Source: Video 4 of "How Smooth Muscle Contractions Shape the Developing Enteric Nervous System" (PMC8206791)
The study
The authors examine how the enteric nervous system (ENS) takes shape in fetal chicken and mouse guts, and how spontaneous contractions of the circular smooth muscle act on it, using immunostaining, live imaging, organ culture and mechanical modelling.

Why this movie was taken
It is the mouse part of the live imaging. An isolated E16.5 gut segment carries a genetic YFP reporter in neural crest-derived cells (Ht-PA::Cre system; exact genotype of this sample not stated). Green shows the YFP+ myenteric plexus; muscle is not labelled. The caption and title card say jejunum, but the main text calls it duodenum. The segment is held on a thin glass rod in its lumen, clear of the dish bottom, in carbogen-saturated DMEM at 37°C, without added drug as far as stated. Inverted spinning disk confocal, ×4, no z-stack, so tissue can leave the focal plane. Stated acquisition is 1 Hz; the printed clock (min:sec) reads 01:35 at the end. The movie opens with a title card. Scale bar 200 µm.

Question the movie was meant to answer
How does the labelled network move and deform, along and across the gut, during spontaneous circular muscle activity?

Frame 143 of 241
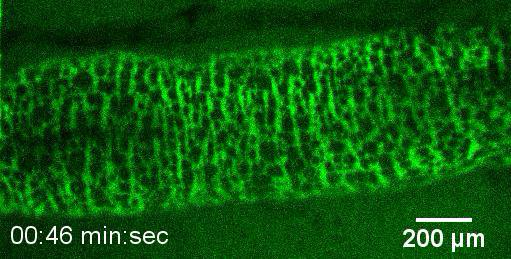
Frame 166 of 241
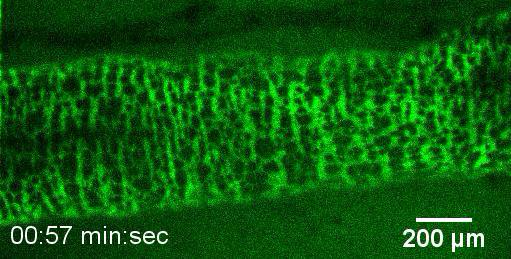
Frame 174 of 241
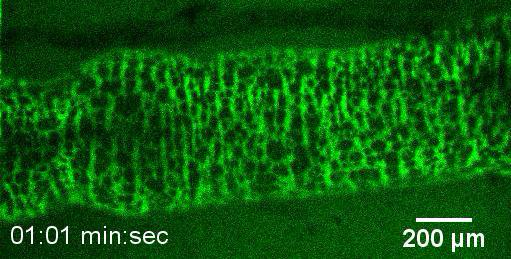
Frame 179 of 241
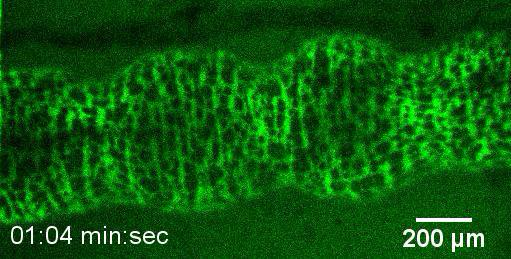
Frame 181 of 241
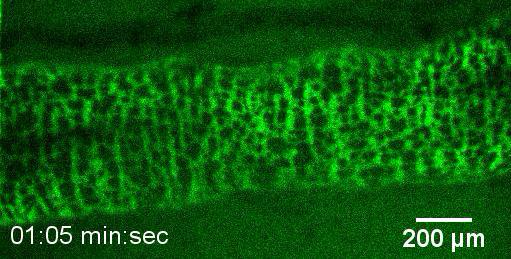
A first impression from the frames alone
Trapped bulges collapse faster than the contraction rings travel. Seen: the bulge at frame 165 is gone in frame 166, one image later, when the wall is narrower and the YFP+ meshes rounder. A similar bulge at frame 179 has largely narrowed by frame 181. Each bulge spans a few hundred µm, but two fronts closing at the usual 100-140 µm/s would cover only about 100-140 µm per image. Inference: propagation alone is too slow. Either luminal pressure is suddenly released as a flanking pinch yields (the right end re-widens in 181), or stretched muscle contracts almost synchronously. The plexus would then switch from circumferential stretch to squeeze in about half a second, probably the fastest strain change in the movie. It also coincides with outward lengthwise displacement around 179-181.

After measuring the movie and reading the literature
Gut bulges between squeezing rings vanish abruptly
When two squeezing rings meet along a fetal mouse gut, the bulge between them vanishes in about one image; overlap of the two rings may be enough to explain this, but help from escaping fluid or stretched muscle could not be ruled out.

What cannot be decided comes first. Pressure, flow and muscle calcium were not recorded, and original timestamps are unavailable; the cause of the collapse is therefore untested.

Rings of circular muscle contraction cross this gut, mostly left to right. Twice they meet others: two rings converge near x=350 px in frames 160-167, and a new pinch appears at frame 179 between flanking rings, leaving two bulges. The reader was right that the bulges go suddenly. In 3 of 3 bulges the last 61-69 px disappears between two images, although bulge 1 had been narrowing for several frames.

Does that need more than propagation? The reader treats rings as sharp edges. Measured rings have slopes tens of pixels wide, so two approaching rings overlap before their centres meet. Adding mirrored lone-wave profiles, without pressure or stretch, gives a final step of at least 61 px in 4 of 8 sequences at lone-wave speed, but only 1 of 8 at the slower speed read from event 1, and 0 of 16 if the profiles do not add. Overlap may suffice; the observed steps lie at its upper end.

Other measurements favour the reader. In bulge 1 the wall narrows as fast as lone waves do in only 5 of 20 same-site comparisons. The left bulge of event 2 has the largest one-frame fall tabulated, 22 points, matched by 0 of 6 single passages there, though next to a clipped edge and not unmatched over two frames. In event 1 a 60 px stretch crosses half level within 0.2 frame; five lone waves need 1.6-3.6. Part of the right flank re-widens faster than in 4 of 4 lone waves in each event, but those rings run leftward and have no lone control.

Against a sealed, bursting bulge, volume in view was already falling before collapse 1, and kept falling in collapse 2. Lost images remain possible: rate and clock disagree by two, and steps at 178 and 180 are isolated spikes, while 164-165 are not. The outward lengthwise shift at 178-181 is real and resembles the direction mapped around one contraction in Fig. 5C.

The source passages and figures opened do not treat collisions. Annihilation of opposed waves is published for chick (PMC5319669). What is new is only the measured closure in one mouse gut. Four other movies, sampled, showed no such closure. I put overlap alone at about 0.5, and assistance by fluid or stretch at about 0.3.

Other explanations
1. Fluid or pressure release as flanks yield. For: at 165-166, x=240 goes -11 to +2 and x=440 -18 to -6 while the bulge falls, and volume in view is flat (0.886 to 0.887). At x=420 re-widening is 13 points/frame against 6-9 in 4 lone waves (0 of 4 match); in event 2 at x=460 it is 16 against 5-10 (0 of 4). Against: at x=240, 2 of 4 lone waves match 13; at x=440, 1 of 4 matches 11. Volume was already leaving (0.982, 0.922, 0.886), so the bulge was not sealed. In event 2 it fell (0.853 to 0.818). The right ring moves leftward and I have no lone leftward ring there as control. About 0.2.
2. Stretch-triggered near-synchronous contraction. For: 0.2-frame crossing; new pinch at 179 in dilated wall; fastest one-frame fall at the left bulge. Against: muscle activity not imaged; the x=180 site is near a clipped edge; event 1 local rates stay inside the lone range. About 0.15.
3. Lost images. For: stated rate and clock disagree; isolated change spikes at 134, 142, 178 and 180. Against: the left third changes little at 165-166 (1.04, 1.13 x median), and 164-165 are not in the top 12 spikes. Event 2's steps are among them (178, 180). About 0.13.
4. Focus loss hiding the wall. Against: the outline itself moves. About 0.02.

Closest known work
Nearest: PMC5319669 (opened by passages). Embryonic chick gut, E5-E9: oral and anal waves at equal speed annihilate on meeting; nucleation makes two opposite waves; the wall is steeper ahead of a ring. Same: meeting, disappearance, new pinches. Differs: chick, no bulge closure in those passages. Left as new: final closure of three bulges measured in E16.5 mouse.
PMC11458798 (opened by passages): mouse embryonic calcium waves both ways, about 50 µm/s at E14.5 and 100 µm/s at E14.5+2. It cites Amedzrovi Agbesi & Chevalier 2022 (Phys Rev Fluids) on colliding contractile waves, not found and not read; it may cover the fluid part.
PMC6158196: unavailable.

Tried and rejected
Corrections to my first version: I had called x=180 a flank site; it is the left bulge centre and has the fastest one-frame fall. I had misread lone-wave columns, left out the failed 'min' superposition (0 of 16), and compared flank re-widening across different sites.
Wall tracking by simple threshold and dynamic programming was replaced by mask outlines. Whole-image change mixes sliding with narrowing. Volume index assumes a round section. Diameter left of about x=175 is clipped by the printed clock. Three-frame rates were not compared: bulge 1 at x=340 goes 18, 10, 1, -12% in 163-166.

